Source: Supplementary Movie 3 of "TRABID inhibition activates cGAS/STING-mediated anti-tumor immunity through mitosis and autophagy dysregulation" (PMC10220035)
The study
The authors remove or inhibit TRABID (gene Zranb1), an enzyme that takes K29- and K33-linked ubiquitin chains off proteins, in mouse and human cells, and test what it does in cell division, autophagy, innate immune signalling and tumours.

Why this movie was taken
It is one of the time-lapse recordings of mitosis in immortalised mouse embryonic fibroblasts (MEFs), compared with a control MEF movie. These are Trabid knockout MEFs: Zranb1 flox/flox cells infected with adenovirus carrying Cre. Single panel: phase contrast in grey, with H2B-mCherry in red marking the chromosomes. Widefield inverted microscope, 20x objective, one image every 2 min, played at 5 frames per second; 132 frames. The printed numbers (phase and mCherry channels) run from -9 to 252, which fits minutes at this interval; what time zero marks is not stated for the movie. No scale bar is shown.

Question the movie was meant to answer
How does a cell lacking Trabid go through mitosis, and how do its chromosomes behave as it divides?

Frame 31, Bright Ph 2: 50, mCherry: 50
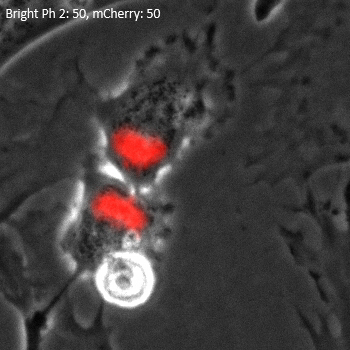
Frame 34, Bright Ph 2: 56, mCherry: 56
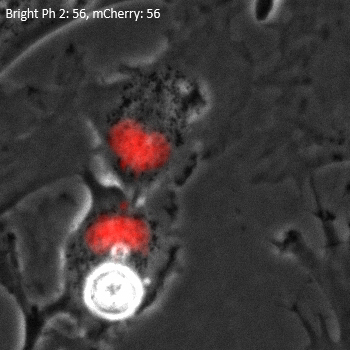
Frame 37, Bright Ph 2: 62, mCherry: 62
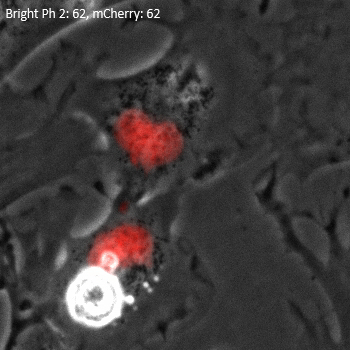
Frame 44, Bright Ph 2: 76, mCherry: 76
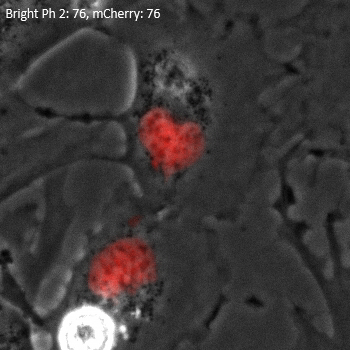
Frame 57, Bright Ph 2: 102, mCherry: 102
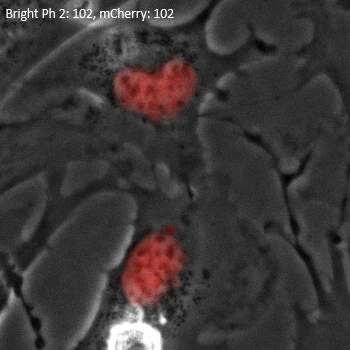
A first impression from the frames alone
The stray dot dims and stretches, then moves abruptly to the nucleus and rounds up: possible late rupture of a chromatin tether. At 62-86 min the dot stands off the second nucleus; by 76 min it is dim and elongated, and its gap is widest near 84 min. By 90 min the gap has closed abruptly, and by 94 min the dot is compact and brighter. The daughters are moving apart over this period. Stretching followed by recoil and rounding is what a thread under tension would do if it broke about 55 min after anaphase onset, with H2B too sparse along it to see. In other cells, actomyosin forces from migrating daughters can break chromatin bridges. A change of focus, rotation of the fragment or ordinary transport could give the same sequence.

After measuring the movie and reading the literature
Stray chromatin fragment near neck: late tether unproven
In one bridged cell division, a small piece of chromatin blurred and for a while pointed toward the likely old neck between the daughters, and then the second daughter's nucleus moved up to meet it, which neither shows nor rules out a hidden chromatin thread breaking.

The needed tests, a thread label, a z-stack and a cut or myosin block, cannot be run on this movie, so a tether and its rupture remain untested. Everything below concerns one dot in one cell.

A Trabid-knockout fibroblast divides with a visible chromatin bridge (36-38 min). A small H2B dot buds from the lower nucleus at 54-56 min and stands off it toward the old neck.

The dimming is real. Fitted peak red falls from 82 to 42 by 78-82 min and recovers to 72-82 by 94-98 min, while fitted total signal shows no trend. The chromatin is spread, not lost. But the dot widens along both axes when dim and is most elongated earlier, at 64-66 min, so height or flattening probably contributes.

The approach is real but mislabelled. The gap closes from about 25 px to zero at 84-90 min, with 13.8 px supplied by the nucleus and 8.4 px by the dot. The dot then jumps 14.5 px and stands off by about 11 px at 94-96 min. A tether end snapping home does not predict this. Stage drift is too small to matter.

Some facts keep a tether alive. At 72-80 min the dot's axis lies within about 10 degrees of a dark streak that may be the neck in 5 of 5 frames. Over all 14 frames only 6 agree, 82-90 min does not, and at 64-70 min the axis mostly points straight at the first nucleus. The first nucleus's tip shortens from a mean of 3.75 to 2.37 px as the gap closes and rarely returns (1 of 74 later frames at 4 px or more). Ordinary rounding after mitosis would do the same. That nucleus also speeds up, but similar speeds recur later with no such event, and the second nucleus moves toward the neck rather than away.

No thread was found, but the display clips background to zero and the bridge itself fades below detection by 50-54 min. That absence is weak.

The paper shows this cell in Fig. 1a, labelling the bridge and, at 80 min, micronuclei beside the dot and the tip. Supplementary Fig. 1 shows other cells. I found no account of the motion in passages read. The nearest opened paper shows actomyosin breaking bridges in interphase, typically about 10 h after mitosis. The other movies give 0 of 4 repeats; one knockdown HeLa cell has a midzone speck that joins a nucleus without this cycle.

Verdict: a bridge-derived micronucleus met by its nucleus, perhaps briefly pulled neckward. Late rupture is possible, about 28%.

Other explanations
1. Late rupture of a thin chromatin tether at about 84-90 min (about 28%). FOR: bridge history; elongation toward the first nucleus at 64-70 min and toward the streak at 72-80 min; the first nucleus's downward tip averages 3.75 px (2.8-4.5) at 60-84 min and 2.37 px (2.0-3.2) at 88-104 min, with only 1 of 74 later frames at 4 px or more; the first nucleus moves 7.0-10.1 px per frame at 84-90 min, its fastest up to then except for one 7.7 px step at 74-76 min. AGAINST: no thread seen (display-limited); small dot recoil; larger outward jump at 94 min; peak brightness recovers steadily from 84 min, not in one snap; elongation not greatest before the supposed break; axis poorly aligned at 82-90 min; the second nucleus moves toward the neck, not away; comparable first-nucleus speeds recur (8.6-8.9 px at frames 65-66, 10.3 at 128); tip loss also fits ordinary rounding of a G1 nucleus.
2. Height, focus or flattening of the dot alone (about 10% as the whole story; likely part of the dimming). FOR: both axes broaden at constant volume. AGAINST: elongation has a direction.
3. Rotation or remodelling of a free micronucleus with no pull (about 7%). FOR: it later rounds (ratio 1.05-1.24 from 104 min). AGAINST: alignment at 72-80 min.
4. Stage jump, splice or bleaching: excluded as cause by drift and by recovery.

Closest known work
Nearest: PMC7347108 (opened): chromosome bridges stretch unevenly in interphase and break by actomyosin force, followed with GFP-BAF. Same idea: break as daughters move apart. Differs: lifetime about 10 h and extension about 150 um, against about 55 min and under 50 um (estimate) here. Left as new: only the track of one fragment in one Trabid-null cell, with no thread or break shown.
PMC8505897 (opened): bridges can break in mitosis and ends retract; whether H2B gaps are real breaks is disputed. Differs: damage marker, mitotic timing.
PMC12528419 (opened): bridged nuclei are under tension and distorted; RhoA-deficient cells break bridges. Similar: nuclear distortion toward the neck. Differs: tension tested, human cells.
PMC10131833 (opened): ANKLE1 processes midbody chromatin; forced breakage yields micronuclei. Differs: nuclease study.
PMC8699595 (abstract only): Aurora B acts in the abscission checkpoint.

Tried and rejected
The first automatic tracker lost the dot at 56-60, 72 and from 94 min and merged it with the nucleus at 90-92 min; replaced by fits and hand-checked positions. Spot counting across movies was uninformative. A second tip measure often picked another bump; weak. Edge widths were noisy. The streak was first placed by eye, then picked automatically (one failed run): this supported 72-80 min only. Claim narrowed from general neck-directed pull to those frames.

